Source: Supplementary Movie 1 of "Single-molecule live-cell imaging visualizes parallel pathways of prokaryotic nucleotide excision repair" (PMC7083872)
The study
The authors image fluorescently tagged DNA repair proteins in living E. coli to measure how long the damage-recognition protein UvrA stays bound to DNA, in cells with or without its partners UvrB and Mfd.

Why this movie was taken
It is an example of the raw imaging. The cells are MG1655 uvrA-YPet, in which chromosomal uvrA is fused to the yellow fluorescent protein YPet and expressed from its own promoter. They sit in a flow cell at 30 °C under flowing growth medium, with no added DNA damage, and are lit with a 514 nm laser (near-TIRF). Single panel: grey is YPet fluorescence; yellow lines are cell outlines drawn as a guide. Printed labels give the frame number and acquisition phase: Phase I is 50 frames and Phase II is 100 frames, each of 100 ms. Here both phases were acquired continuously, without dark intervals, so 150 frames cover about 15 s. Scale bar 5 µm.

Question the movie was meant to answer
How is the UvrA-YPet signal distributed inside the cells, and what happens to it over time under laser illumination?

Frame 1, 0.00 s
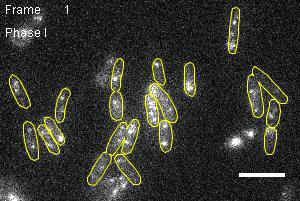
UvrA is surveying the chromosome for lesions in growing *E. coli* that have received no added damage. In nucleotide excision repair, UvrA works as a dimer that recognises distorted DNA and helps load UvrB; UvrA then leaves, UvrC cuts the damaged strand on both sides, and UvrD, DNA polymerase I and ligase remove and replace it. Mfd offers a second route, bringing UvrA to RNA polymerase stalled on a lesion. Here every UvrA comes from its own chromosomal promoter and carries YPet, so the signal reports roughly native amounts; other work counted about 85 UvrA per cell (PMC5007444).

At the start, before much bleaching, UvrA-YPet fills most of each outlined cell as a grainy haze with brighter spots along its length, often several per cell. In other work about 40% of UvrA in undamaged cells sat still on DNA and the rest moved slowly through brief DNA contacts (PMC5007444). The spots are therefore probably held UvrA, though overlapping molecules could also make them, and the haze probably mixes moving UvrA, crowded bound UvrA and autofluorescence. Neighbouring cells differ: one in the central cluster is about twice as bright as the average cell, perhaps from uneven expression, focus or illumination. Continuous laser light should now darken YPet, thinning the signal towards single molecules whose binding can be followed; some darkened YPet can later return to the bright state (PMC5910403). One frame cannot yet show how long any spot lasts.

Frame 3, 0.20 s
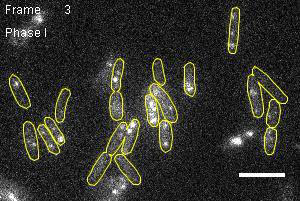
UvrA is already sorting into molecules that stay put and molecules that do not. In the upper cell of the end-to-end pair, a bright UvrA-YPet focus holds its place through all three exposures, as does one near the pole of a cell in the left-hand cluster. Staying compact and in place for about 0.3 s supports UvrA being held on DNA. The test is not perfect, because UvrA that is not held is slow too: at the 0.3 µm²/s measured in other work (PMC5007444) it would wander only about 0.4 µm along the cell in this time, so it would look like a smear rather than fill the cell.

Other foci are gone or much weaker within 0.2 s: the small cell at the top of the central cluster nearly loses the spot near its pole, and the curved cell on the left fades to a faint haze. Bleaching, a brief YPet dark state, release from DNA or movement out of the thin lit layer would all look like this, and a single loss cannot tell them apart. Bleaching alone cannot explain one cell of the X-shaped group, where signal toward the outer pole brightens as a focus near the inner end fades; UvrA there has probably moved or bound anew.

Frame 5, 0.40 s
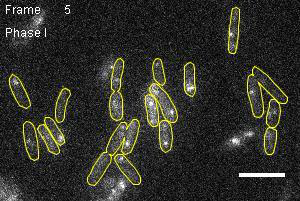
UvrA is exchanging between sites quickly while bleaching thins the labelled pool. The focus that had held still in the upper cell of the end-to-end pair loses about half its brightness between one exposure and the next. Such an abrupt step fits one of a few UvrA-YPet molecules bleaching or leaving the DNA. The packed cell in the central cluster dims by about a fifth by 0.40 s, so fewer molecules now overlap there and one focus stands out.

Some sites brighten against this trend. In the long cell beside it, a weak signal near the far pole becomes a strong focus, and the X-group cell regains the inner-end focus it had at the start while its outer-pole signal fades. Bleaching cannot create these gains; UvrA probably bound there or entered the lit layer, although YPet recovering from a dark state could look the same. Meanwhile, UvrA near the lower pole of the cell beneath the central cluster stays in place, consistent with longer-lived DNA binding. With no added damage, that need not mean a lesion is being repaired.

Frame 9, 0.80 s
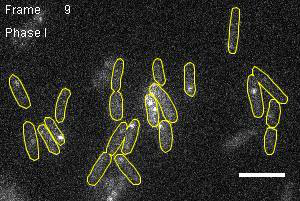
UvrA is mixing brief visits with sites that stay occupied. The focus near the pole of a left-hand cluster cell and one in the upper part of the larger right-hand cell have both been lit in all nine exposures so far, so each site has been held for about 0.9 s, by one long-bound UvrA or by successive molecules. In the cell beneath the central cluster, the lower UvrA-YPet focus fades between 0.50 and 0.70 s, while the one near the opposite pole, also there since the start apart from a dip around 0.30 s, stays bright at 0.80 s. Seeing both together argues against one molecule relocating; separate binding events fit better.

Elsewhere turnover is fast. The tall isolated cell loses its mid-cell focus and is nearly dark by 0.80 s. The packed central cell drops by about a third from 0.20 to 0.60 s, then regains part of it with several bright foci, so its dimming was not all permanent bleaching. In the X-group cell both end sites are weak at 0.50 and 0.60 s, both relight at 0.70 s, and only the outer one remains at 0.80 s, which fits either rebinding or YPet blinking.

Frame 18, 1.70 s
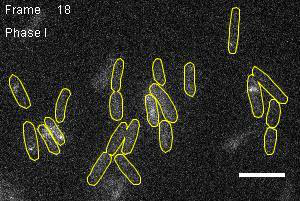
UvrA stays at a few sites for well over a second even as bleaching leaves many cells with only haze. The polar UvrA-YPet focus in the left-hand cluster is still compact at 1.70 s, lit in every exposure since the start, and the focus in the upper part of the larger right-hand cell has lasted equally long. In the largest cell of that left-hand cluster, UvrA in the lower half, weak around 0.80 s, brightens at 1.00 s and remains to 1.70 s, shifting slightly toward the pole. Such stays suit UvrA's mean time on undamaged DNA, about 3 s in other work (PMC5007444), though successive molecules at one site could look alike.

Other sites flicker. The X-group cell shows foci at its outer pole and inner end together at 1.00 s, both fade 0.1 s later and the inner one is back at 1.20 s, so one UvrA shuttling between the ends cannot explain them. The packed central cell holds bright foci to about 1.2 s, then dims by nearly a third by 1.40 s, consistent with cumulative bleaching. The tall isolated cell relights its earlier mid-cell site from 0.90 to 1.20 s and later shows a focus near its lower end, so its labelled UvrA was not exhausted.

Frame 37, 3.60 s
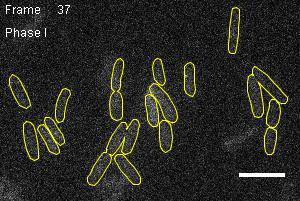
UvrA is approaching the single-molecule regime: mean cell signal has fallen to about 37% of its start, so individual stays on DNA stand out, some long and some short. The longest hold is the polar focus in the left-hand cluster, lit in every exposure from the start to 2.50 s at fairly steady brightness and then lost within about 0.3 s. That fits one or a few UvrA-YPet held in place until they bleached or left. In the larger right-hand cell, signal in the upper part is present in almost every exposure until 3.40 s; it has edged about 0.4 µm toward the pole since the start, dims near 3.0 s, brightens at 3.30 s and is dark by 3.50 s. DNA-bound UvrA on a slowly moving chromosome, or handover between molecules, would both explain it.

Shorter visits occur too. The curved cell lights up at mid-cell for about 0.3 to 0.4 s, ending after 3.40 s, which fits brief binding, although YPet blinking on and then bleaching would look alike. A left-hand cluster cell shows recurring foci in its upper half until about 3.5 s, and the packed central cell flares near 2.1 s. By 3.60 s nearly every cell has only faint haze. Near-simultaneous release everywhere is unlikely, so cumulative bleaching probably explains most of this decline.

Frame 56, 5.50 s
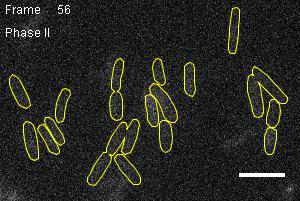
UvrA is now visible mostly as isolated visits, one or two per cell at a time, because so few labelled copies remain. The clearest is in the upper part of the larger right-hand cell: after a dark gap of about half a second, a compact UvrA-YPet focus returns close to its old place and stays from about 4.0 to 4.9 s, then weaker signal flickers roughly half a micrometre lower until about 5.4 s. A molecule held on DNA for nearly a second, then released and caught again nearby, would explain this; so would two molecules, or one that blinks. Repeated use of one site is only a guess.

Other visits are briefer. Signal sits near the lower pole of the middle left-hand cluster cell from 3.90 to 4.10 s. In the upper cell of the end-to-end pair it lies near the junction at 3.90 s, higher up at 4.20 s, and is lost by 4.60 s. The small top central cell shows signal for three exposures, first above mid-cell at 4.50 s and then lower, compact by 4.70 s, so UvrA there probably moved and was then briefly held. The switch to Phase II brings no distinct change, as expected with illumination uninterrupted. In this method the second phase is when YPet molecules that had gone dark are caught returning (PMC5910403), so a new focus need not be newly arrived UvrA.

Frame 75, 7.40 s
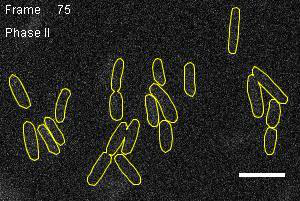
UvrA visits have become rare: most outlined cells show only faint haze, and mean signal is near a fifth of its start, so few bright UvrA-YPet copies remain. In the larger right-hand cell, signal flickers at 5.60 s and then closer to the pole, with a compact focus at 6.10 s that is lost by 6.40 s. Signal has been present in the upper part of this cell for much of the movie so far, which strengthens the case for repeated occupancy, but one bound molecule whose YPet blinks would look the same, and a specific lesion there cannot be inferred. Two short visits also occur in the left-hand cluster: a focus in the lower half of the middle cell at 6.70 s that fades by 6.90 s, and a broader one at the upper pole of its neighbour at 7.20 to 7.30 s.

Just beyond the right-hand cluster, an unoutlined, elongated patch shows a small recurring spot at its near end from 6.60 to 7.30 s. The patch has been there since the first exposure, when it was among the brightest objects, and it faded steeply over the first second as outlined cells also lost signal, so it is probably another cell, partly out of focus, with its own UvrA. By 7.40 s no distinct focus remains in the outlined cells; UvrA may still be binding, but dark copies are invisible.

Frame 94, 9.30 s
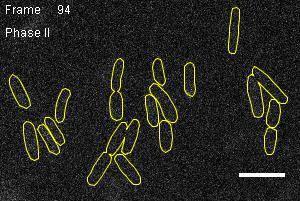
UvrA-YPet is now almost entirely dark in the outlined cells: mean signal is about 13% of its start and they show little beyond faint haze. The clearest visit is in the left-hand cluster, where a small, weak focus appears in the middle cell at 8.00 s but not at 7.70 or 8.40 s, with a fainter hint near its lower pole around 9.1 s. These would fit a surviving UvrA-YPet held briefly on DNA, although signals this close to the noise are tentative. The right-hand cell whose upper part lit repeatedly shows no clear focus, consistent with its visible copies having left the DNA, bleached or gone dark for a while.

The unoutlined patch near that cluster lights again, with a spot at its near end around 8.0 s and another at mid-length at 8.30 to 8.40 s, which strengthens the idea that it is another cell with its own UvrA. The very sharp point outside any cell at 9.00 s is probably a detector event, not UvrA. UvrA whose YPet is dark may still be surveying DNA, so this quiet does not mean repair has stopped.

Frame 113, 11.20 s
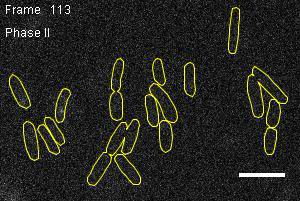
UvrA-YPet stays dark in nearly all outlined cells until the curved cell on the left suddenly shows at least two bright sites at once. Its signal is near background until about 10.8 s, rises weakly, and at 11.00 and 11.10 s resolves into one focus in the upper half and a brighter one in the lower half, about 1.6 µm apart; by 11.20 s mainly the lower one remains. Two separated foci through two exposures are hard to explain by one moving molecule, so at least two UvrA-YPet are probably fluorescing there, each compact enough to be held on DNA. This cell's last clear focus was near 3.4 s, and YPet returning from a dark state, known from this kind of imaging (PMC5910403), is the likeliest source. UvrA entering the lit layer is possible, but less likely for two molecules at nearly the same moment.

The upper-left cell keeps a faint, flickering haze, with one weak spot near mid-cell at 10.10 s, perhaps a little mobile UvrA plus autofluorescence. Elsewhere the lack of change fits a nearly exhausted pool of bright UvrA, with only rare visits left to see.

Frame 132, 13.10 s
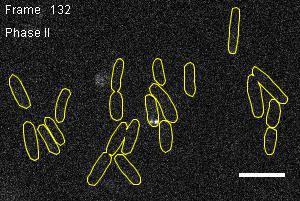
A few UvrA copies still fluoresce, and they surface in otherwise dark cells. In the curved cell the lower site is lost after 11.20 s and the upper one lights again at 11.40 and 11.50 s before going dark, as expected if each of two UvrA-YPet blinks and ends on its own. The larger right-hand cell lights once more in its upper part at 11.60 to 11.80 s, more than five seconds after its previous clear focus, so YPet probably recovered there or another UvrA bound nearby. The upper cell of the end-to-end pair shows a short focus at 12.40 to 12.50 s.

The left-hand cell of the central cluster has the most persistent signal. UvrA-YPet appears beside one side of its lower pole at 11.90 s, is bright to 12.10 s and flickers there to 13.10 s, when a second focus lights on the other side of the pole, about 0.6 µm away. At least two copies are probably present. The extreme poles of *E. coli* are often DNA-poor, so DNA binding is not certain.

The broad blur beside the end-to-end pair switches on at 11.40 s and stays in one place, where an unoutlined haze lay at the start. It is probably one or a few UvrA-YPet in an out-of-focus cell there, not drifting material.

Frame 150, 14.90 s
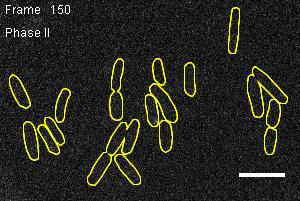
A few surviving UvrA-YPet are still being caught and lost at the lower pole of the left-hand cell of the central cluster. Both sides of the pole are lit at 13.20 s; the focus on the first side flickers and edges inward until 13.60 s, and little more than weak haze remains by 13.80 s. The second side relights at 13.90 s, dims at 14.00 s, is bright from 14.10 to 14.60 s and is barely above the haze at 14.90 s. Reappearing in the same place favours a held molecule whose YPet blinks, but UvrA moving in the haze and being recaptured would look similar. DNA binding there remains probable, not shown. One X-group cell shows a weak spot at 14.00 to 14.10 s.

The stationary blur beside the end-to-end pair dims for about 0.2 s near 13.30 s, recovers, and goes out in a single step at 13.90 s. On-off steps like these fit very few fluorescing UvrA-YPet in an out-of-focus cell, held or confined for about 2.5 s.

Other outlined cells stay essentially dark, and mean signal is about 8% of its start. Over 15 s UvrA has gone from crowded haze and foci, a few held for 2 to 3 s, to rare and mostly subsecond visits, mainly through YPet bleaching. Because bleaching also ends foci, these durations probably understate true binding times; adding dark intervals between exposures can separate the two.

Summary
UvrA searches the *E. coli* chromosome for distorted DNA and helps load UvrB for excision repair; Mfd can bring it to stalled RNA polymerase. UvrA-YPet reports native-promoter UvrA in cells with no added damage. At 0.00 s it fills most cells as grainy haze with several foci, probably slow-moving and crowded molecules plus UvrA held on DNA. Many foci come and go within tenths of a second, but a few sites stay lit far longer: a left-hand cluster pole to 2.50 s and the upper part of the larger right-hand cell in almost every exposure to 3.40 s. Mean cell signal halves by about 2 s and is about 27% of its start at 5.5 s. Isolated visits then stand out, most under half a second, one lasting from about 4.0 to 4.9 s. After 7.40 s visits are rare: two simultaneous foci in the curved cell at 11.00 s, and repeated foci at a central-cluster cell's lower pole from 11.90 to 14.60 s. By 14.90 s about 8% of the signal remains. YPet bleaching probably drives this decline and YPet returning from dark states probably supplies some late foci, so UvrA may still be searching unseen.

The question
UvrA-YPet is distributed as diffuse signal along the cells plus discrete foci, several per cell at first and differing between cells (0.00 s). Over time foci appear and vanish, some within 0.2 s and a few after 2 to 3 s, while overall signal falls in every cell, fast in the first second and then slowly: 37% of the start at 3.60 s, 13% at 9.30 s and about 8% at the end.

The movie answers this clearly for distribution and loss of signal. It only partly answers why: decline in every cell under continuous light fits bleaching, but there is no low-light or dark-interval control. It cannot give true binding times, because release, bleaching, blinking and movement out of the lit layer all end a focus; other work found about 3 s on undamaged DNA after correcting for bleaching (PMC5007444). Nor can it show effects of UvrB or Mfd.

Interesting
1. UvrA signal in the upper part of the larger right-hand cell is nearly continuous from 0.00 to 3.40 s, returns from about 4.0 to 4.9 s, flickers to about 6.2 s and lights again at 11.60 to 11.80 s, within about a micrometre. The recurrence is clear; its cause is not. It could be a preferred DNA site, several molecules, or a bound, blinking YPet. Compare with blinking in fixed cells or immobilised YPet, and use a photostable HaloTag dye.

2. One central-cluster cell starts about twice as bright as the average cell and keeps bright foci to about 1.2 s, with a flare near 2.1 s. It may contain more UvrA, perhaps through spontaneous SOS induction, since *uvrA* is LexA-regulated and SOS levels vary between undamaged cells (PMC9136515). The difference is clear, the cause a guess; uneven light or focus could contribute. Test with an SOS reporter and a non-cleavable LexA strain.

3. Some foci sit near poles: a left-hand cluster cell (0.00 to 2.50 s), the cell beside the central cluster (both ends, early), and a central-cluster cell late on, where both sides of the pole lit at once at 13.10 s. UvrA could be binding at the nucleoid edge or be held off DNA; in other work slowly moving UvrA was nearly always within the nucleoid, with no sign of recruitment to the inner membrane (PMC5007444). Positions are fairly sure, meaning uncertain. Test with a nucleoid marker and DNA-binding-defective UvrA.

